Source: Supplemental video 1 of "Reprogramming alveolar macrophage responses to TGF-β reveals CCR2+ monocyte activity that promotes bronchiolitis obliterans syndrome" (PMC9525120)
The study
The authors transplant mouse lungs into C57BL/6 (B6) recipients to model bronchiolitis obliterans syndrome, a form of chronic rejection, and study how alveolar macrophages, monocytes and CD8+ T cells take part in it.

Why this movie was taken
It is one of two intravital 2-photon movies of T cells and alveolar macrophages in transplanted lungs of living mice. PD-1+CD49a+CD8+ T cells, sorted from lung allografts, were labelled with CFSE (green) and put into the airway of the recipient about a day before imaging. Alveolar macrophages are labelled with a Siglec-F antibody (red). The paper does not say what blue shows. The transplant is either FVB (allogeneic) or B6 (syngeneic, control); neither caption nor frames say which, though allogeneic is named first in the text. Single panel, 3D view; stacks were 24 z sections, 2.5 µm apart. Printed clock 0:00:00 to 0:15:45; scale bar 20 µm.

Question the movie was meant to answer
Do these T cells and alveolar macrophages touch in the transplanted lung, and for how long?

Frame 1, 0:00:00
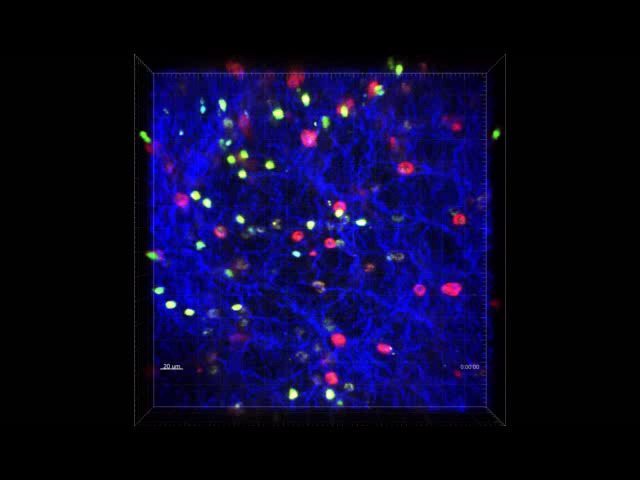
In this living transplanted lung, two immune populations share the airspaces: alveolar macrophages, which patrol the alveolar lining and clear debris and surfactant, and CD8+ T cells sorted from allografts and put into the airway about a day earlier. From other work, CD49a is a collagen-binding integrin typical of tissue-resident T cells, and PD-1 marks cells that have met antigen. A T cell must touch another cell to read its MHC-peptide, so the experiment asks whether these cells meet macrophages and stay. If the graft is allogeneic, macrophages of donor origin could display foreign MHC, but the graft type is not stated here.

The transferred T cells have persisted in the graft as many compact, mostly rounded CFSE-bright cells, roughly 8–10 µm across. Siglec-F-positive macrophages are larger and mostly dispersed singly, some with rim-like staining as expected of a surface label. The unlabelled-in-paper fibrous meshwork, probably matrix collagen, surrounds darker rounded spaces that are probably alveoli. Most T cells lie apart from macrophages, but several overlap or abut one, including a pair near the centre; in this 3D view, cells at different depths can seem to touch. Dim, mottled cells may be autofluorescent or carry debris. One frame shows proximity only, neither motility nor contact duration.

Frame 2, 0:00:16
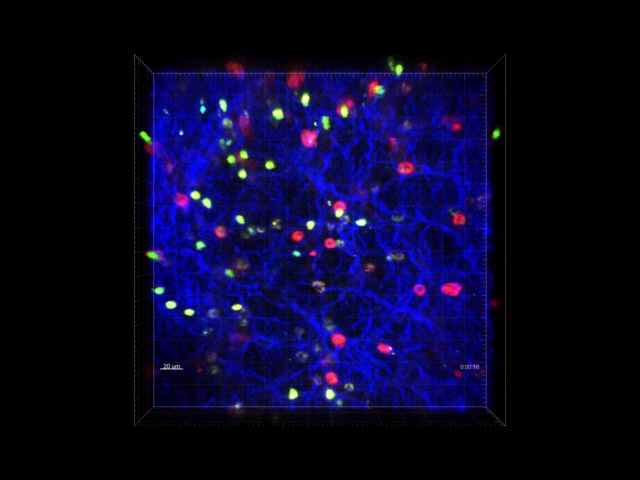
Over these 16 seconds neither population visibly relocates. The CFSE-labelled T cells and Siglec-F-positive macrophages keep their places and neighbours, and small differences in T-cell outline are too slight to count as crawling. In other tissues, freely migrating T cells often cover 5–10 µm per minute, so a fast crawler would have shifted roughly 1–3 µm here. Most of these T cells moved less than that, which hints at slow or paused cells, perhaps held by adhesion to matrix or neighbours. T cells also stop and start, however, so one short interval cannot establish arrest.

The T cell against a macrophage near the centre stays apposed, as do the overlapping pairs nearer the upper edge. This is compatible with continuing contact, but two immobile cells at different depths would look the same. The meshwork looks crisper throughout, which probably reflects image quality, since matrix would not remodel this broadly in seconds.

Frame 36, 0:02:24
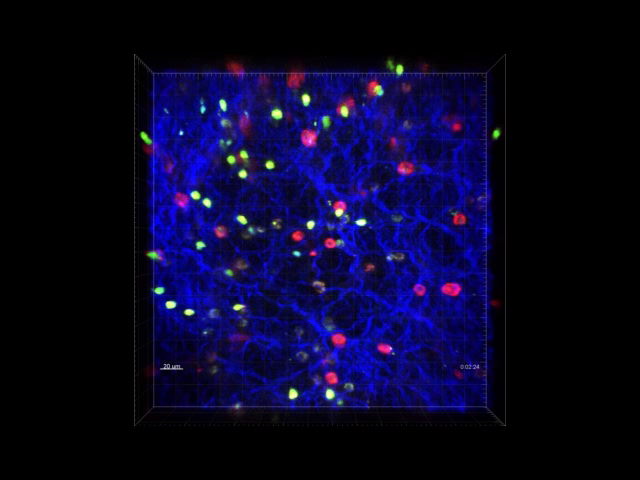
Over about two minutes, most transferred T cells hold their positions, typically shifting by well under 1 µm, which strengthens the case for slow or arrested behaviour. In the influenza-infected mouse trachea, CD8+ T cells held back by antigen average about 2 µm per minute, and blocking peptide–MHC speeds them up [PMC5028057], so these cells are slow even by airway standards. The few exceptions are small. A T cell left of centre and another toward the lower left each shift by roughly 1–2 µm and become more elongated or pointed, which suggests cortical actin activity or a slight probing movement without sustained crawling.

The central T cell stays against its macrophage throughout, as do the overlapping pairs near the upper edge, and a T cell at the left margin also overlaps a Siglec-F-positive cell throughout, so any real contacts there have lasted over two minutes. That would suit stable adhesion, possibly with antigen recognition. However, T cells standing apart from any labelled macrophage are equally still, so macrophage contact alone cannot explain the arrest. CD49a is not an obvious brake either: ex vivo, it helps lung-resident T cells to move [PMC7917134]. Nearly all Siglec-F-positive macrophages also stay put, showing no pursuit of T cells; one at the upper-left margin begins to draw in a lobe beside its T cell.

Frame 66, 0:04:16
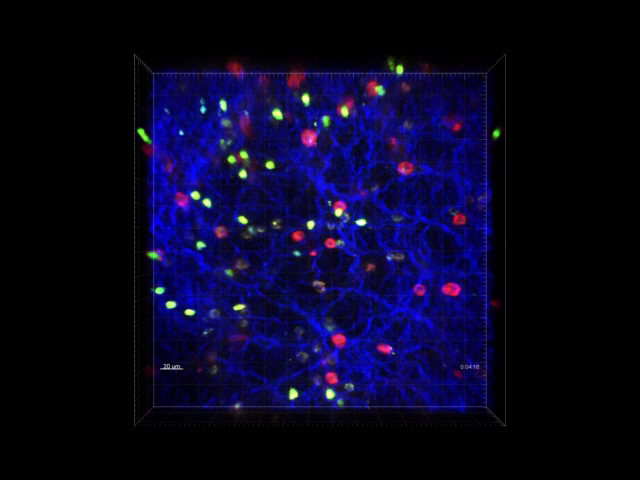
The T cells remain largely anchored but not inert: a few remodel their shape with little travel. The T cell at the upper-left margin stretches by about 3 µm, extending mainly away from the macrophage it had abutted, so that its body shifts off that cell and a narrow gap begins to open. The macrophage contributes, because it goes on drawing in the lobe that lay beside the T cell. The T cell toward the lower left, earlier pointed, draws out into a slim rod in place. Such reshaping suggests living cells with active cortical actin, probing or preparing to crawl while still held by adhesion, although rotation within the 3D view could contribute.

The central T cell keeps its place against its macrophage, so if that contact is real, it has now lasted over four minutes. The two upper pairs diverge slightly: one stays overlapped, while in the other the T cell shifts about 1 µm outward and overlaps its macrophage less, perhaps loosening its contact, though the two still appear to abut. The other macrophages barely move, and many T cells away from them stay equally still, so tissue adhesion remains a plausible alternative to macrophage-induced arrest.

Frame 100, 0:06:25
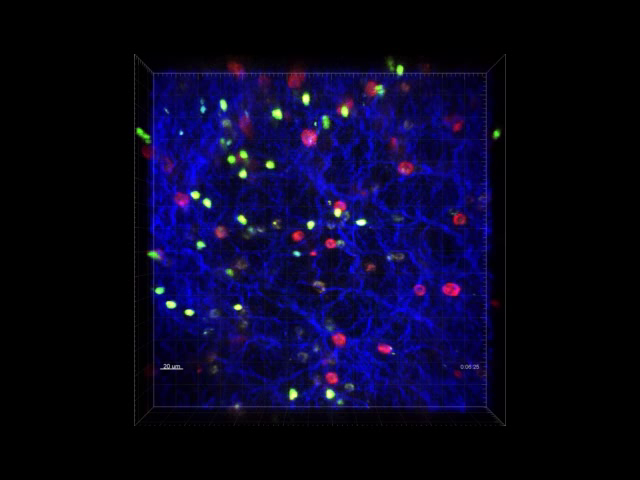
The T cells keep reshaping without migrating, so extension is reversible here rather than the first step of a crawl. The rod-shaped T cell toward the lower left shortens by about 3 µm: one end draws in while the other stays roughly fixed, leaving a compact cell in nearly the same place. This probably reflects actomyosin retraction around an anchored point, which weakens the earlier idea that it was preparing to crawl, though a tilt in depth could also foreshorten it.

At the upper-left margin, a T cell–macrophage pair comes apart, and here the macrophage does much of the moving. It rounds up after losing its lobe, and its body shifts about 2–3 µm away, while the T cell stays stretched and becomes more segmented, leaving a gap of roughly 3 µm between them. The macrophage probably withdrew its own edge, though a change in depth at this margin could exaggerate the gap.

The central T cell remains against its macrophage, so that contact, if real, now exceeds six minutes. At the upper edge, the T cell that had shifted outward still abuts its macrophage and looks more lobed, so the possible loosening has not become detachment. The other macrophages stay put, and isolated T cells are just as stationary, leaving adhesion to tissue a viable explanation.

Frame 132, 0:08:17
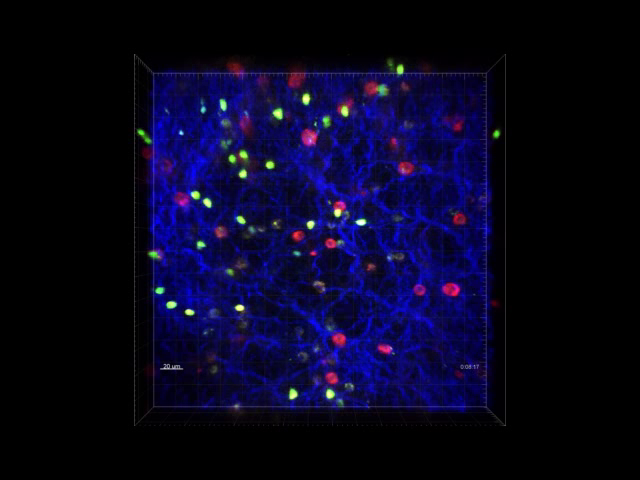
The T cells keep reworking their shape and local contacts without setting off to crawl. At the upper edge, the T cell that had been drifting off its macrophage moves about 2–3 µm further outward and rounds up, so their overlap is largely lost and they now meet at most along their edges. Because the macrophage stays put, the T cell is probably loosening its own adhesion, though a change in depth could contribute and detachment is not certain. A neighbouring elongated T cell also becomes more compact. Toward the lower left, the former rod re-extends slightly and shifts 1–2 µm, as an anchored cell with active actomyosin might.

The central T cell stays on its macrophage, an apparent contact now lasting over eight minutes, so apposition is not equally stable across pairs. At the upper-left margin, the stretched T cell narrows in the middle and resembles two beads. A continuous bridge, about two-thirds as bright as the dimmer bead, still joins them, so this is more likely one cell with a constricted waist than two touching cells. It remains separated from the macrophage it had abutted.

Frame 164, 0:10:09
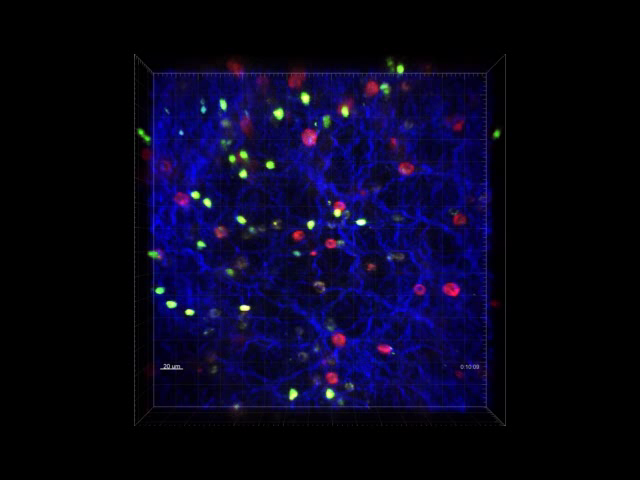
One T cell has switched from reshaping in place to brief crawling. The former rod toward the lower left slides about 4–5 µm, creeping at first and then covering more than half that distance in roughly the last 15 seconds, about 10 µm per minute. Both its ends advance and its long axis lies along the path, as expected if actin pushes the front while actomyosin frees the rear. No labelled macrophage lies close by, so this may be a local search, although dim, mottled cells lie beside its path and could be unlabelled partners.

At the upper edge, the T cell leaving its macrophage becomes lobed, and since about half a minute into this interval a narrow gap has shown between them, making detachment more likely. The upper-left pair is also further apart, by about 5 µm, as its macrophage moves off another 2 µm. The central T cell still sits on its macrophage, an apparent contact of over ten minutes. Most other T cells and macrophages stay put, so this movement is not whole-tissue drift, and T-cell arrest is a state that individual cells can leave.

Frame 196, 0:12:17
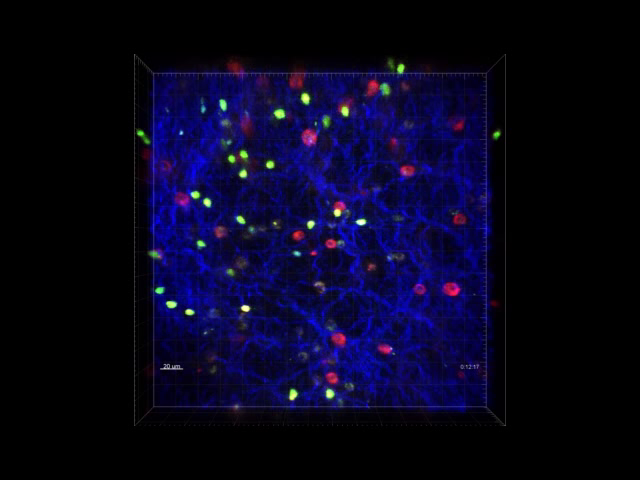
The T cell that had broken into a crawl toward the lower left stops again. It advances by about 1 µm over these two minutes and stays elongated at first, then shortens into a compact, slightly tilted cell about a minute in. The crawl was therefore a brief burst, probably ended when the cell lost front-to-rear polarity and actomyosin pulled its ends together, with no labelled macrophage beside it to account for the stop.

One Siglec-F-positive macrophage, right of centre and away from labelled T cells, creeps gradually by about 2 µm while its neighbours hold still. This suggests slow surveying of the alveolar surface, at a pace similar to or slower than the roughly 0.5–1 µm per minute reported for alveolar macrophages in other mouse lungs [PMC12594175], though local tissue shift is possible.

At the upper edge, the T cell rounds up and its macrophage becomes taller and tapered, but the narrow gap between them changes by less than 1 µm. The pair therefore stays separated or barely touching, with no clear re-attachment. The central pair remains together, an apparent contact now exceeding twelve minutes.

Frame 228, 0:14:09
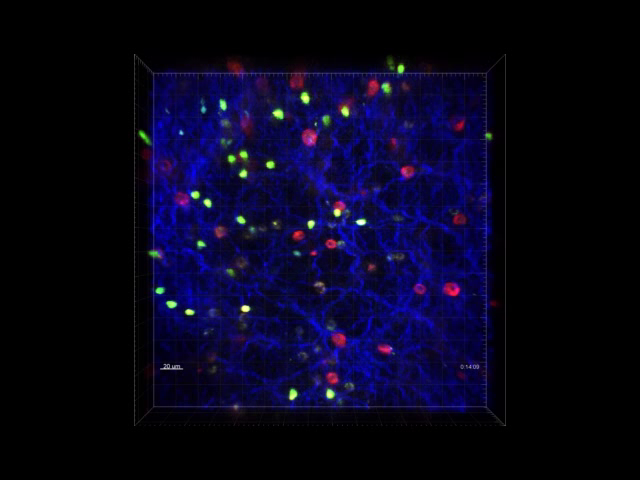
Short-range motility continues at the graft's edges while most T cells stay anchored. The T cell at the upper-right margin shifts about 7 µm inward in a single step of roughly half a minute, then holds. This fits another brief crawling burst at a speed typical of T cells, although it sits at the edge of the imaged volume, so movement in depth, clipping or a second cell coming into view could contribute. At the upper-left margin, the two beads merge into one smooth, slim rod of about the same length, as expected of a single cell whose constriction has relaxed.

At the upper edge, the T cell that left its macrophage becomes lobed, and the narrow gap between them persists with little change. Overlap has not returned since it was lost, so this looks more like an encounter that ended than one repeatedly broken and renewed. The central pair remains together, an apparent contact now exceeding fourteen minutes. The T cell that crawled toward the lower left stays parked. Most macrophages change outline slightly without travelling, while the one right of centre creeps about 1 µm more.

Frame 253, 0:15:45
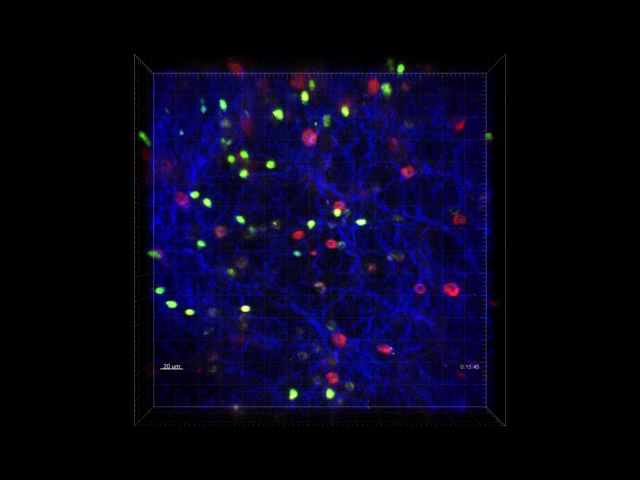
A T cell comes into view over a macrophage, passes along its edge and leaves, showing that brief new encounters can still begin among mostly anchored cells. At 14:41 a faint, drawn-out CFSE signal first appears across a Siglec-F-positive macrophage near the upper edge, where none was seen at the start of this interval. By 14:57 a compact T cell sits at that macrophage's lower edge, just above a stationary T cell. It then moves about 6 µm in roughly 16 seconds, another 3 µm in the next 16, and halts about 3 µm clear of the macrophage. It probably came from another depth or from outside the volume, perhaps surveying the macrophage surface. Its first step is fast for a T cell, so passive movement in the airspace or a change in depth may contribute. Any contact lasted around half a minute.

The T cell below it stays put, as do most others. The T cell that left its macrophage at the upper edge remains lobed beside it, without clear re-attachment. The central pair persists to the end, an apparent contact of nearly 16 minutes, the whole movie. Stable and transient associations therefore seem to coexist, but stillness away from macrophages means their cause remains unresolved.

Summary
In the living transplanted lung, transferred CD8+ T cells share the tissue with Siglec-F-positive alveolar macrophages. A T cell must touch another cell to read its MHC-peptide, so its movement limits which cells it can sample. Here most T cells behaved as anchored but active cells: of 33 followed from start to end, 30 finished within 3 µm of where they began, while some changed shape, probably through actomyosin. Movement came in short bursts: a T cell toward the lower left slid 4–5 µm between 8:17 and 10:09, then parked by 12:17. One at the upper-right margin shifted about 7 µm before 14:09, and a T cell first seen over a macrophage at 14:41 passed along its edge and left. The central T cell–macrophage pair stayed together from 0:00 to 15:45. In an upper-edge pair, the T cell withdrew while its macrophage stayed put, and a narrow gap has persisted since about 8:49. In an upper-left pair, the macrophage drew in a lobe and shifted away as its T cell stretched. Most other macrophages stayed in place; one right of centre crept slowly from about 10:09.

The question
The movie answers this partly. Some T cells and macrophages appear to touch, for very different times. The central pair, one overlapping upper pair and a left-margin pair are together throughout (0:00 to 15:45), giving apparent contacts of at least 15 min 45 s; start and end lie outside the movie. Another upper pair overlaps until 6:25, meets at most at its edges by 8:17 and shows a narrow gap afterwards. The upper-left pair abuts at first and is about 3 µm apart by 6:25. The late arrival near the upper edge touched its macrophage for about half a minute at most. Most T cells have no obvious macrophage partner. Overlap in a 3D view cannot prove membrane contact, and with the graft type unstated, nothing here shows that alloantigen drives it.

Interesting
First, T cells far from labelled macrophages were as still as the central paired cell, and many T cells in the study's companion movie also barely moved. Arrest may come from adhesion to tissue or from unlabelled antigen-presenting cells; in infected mouse trachea, blocking peptide–MHC speeds CD8+ T cells up [PMC5028057]. CD49a is an uncertain brake, since ex vivo it helps lung-resident T cells move [PMC7917134]. I am confident of the stillness, not its cause. Blocking MHC class I, CD49a or other integrins, with tracking in 3D, would separate these.

Second, the lower-left T cell reshaped, slid and stopped with no labelled macrophage beside it, suggesting stop-and-go search driven by internal polarity changes. I am fairly sure of the sequence, but it is one cell. Longer imaging with an F-actin reporter and many tracks would test it.

Third, dim, mottled, sometimes ring-like cells lie among the labelled ones and hardly move. They could be autofluorescent phagocytes, or macrophages that took up T-cell debris. I am unsure. Imaging grafts without CFSE-labelled cells, or sorting these cells to test for CFSE and macrophage markers, would distinguish these.

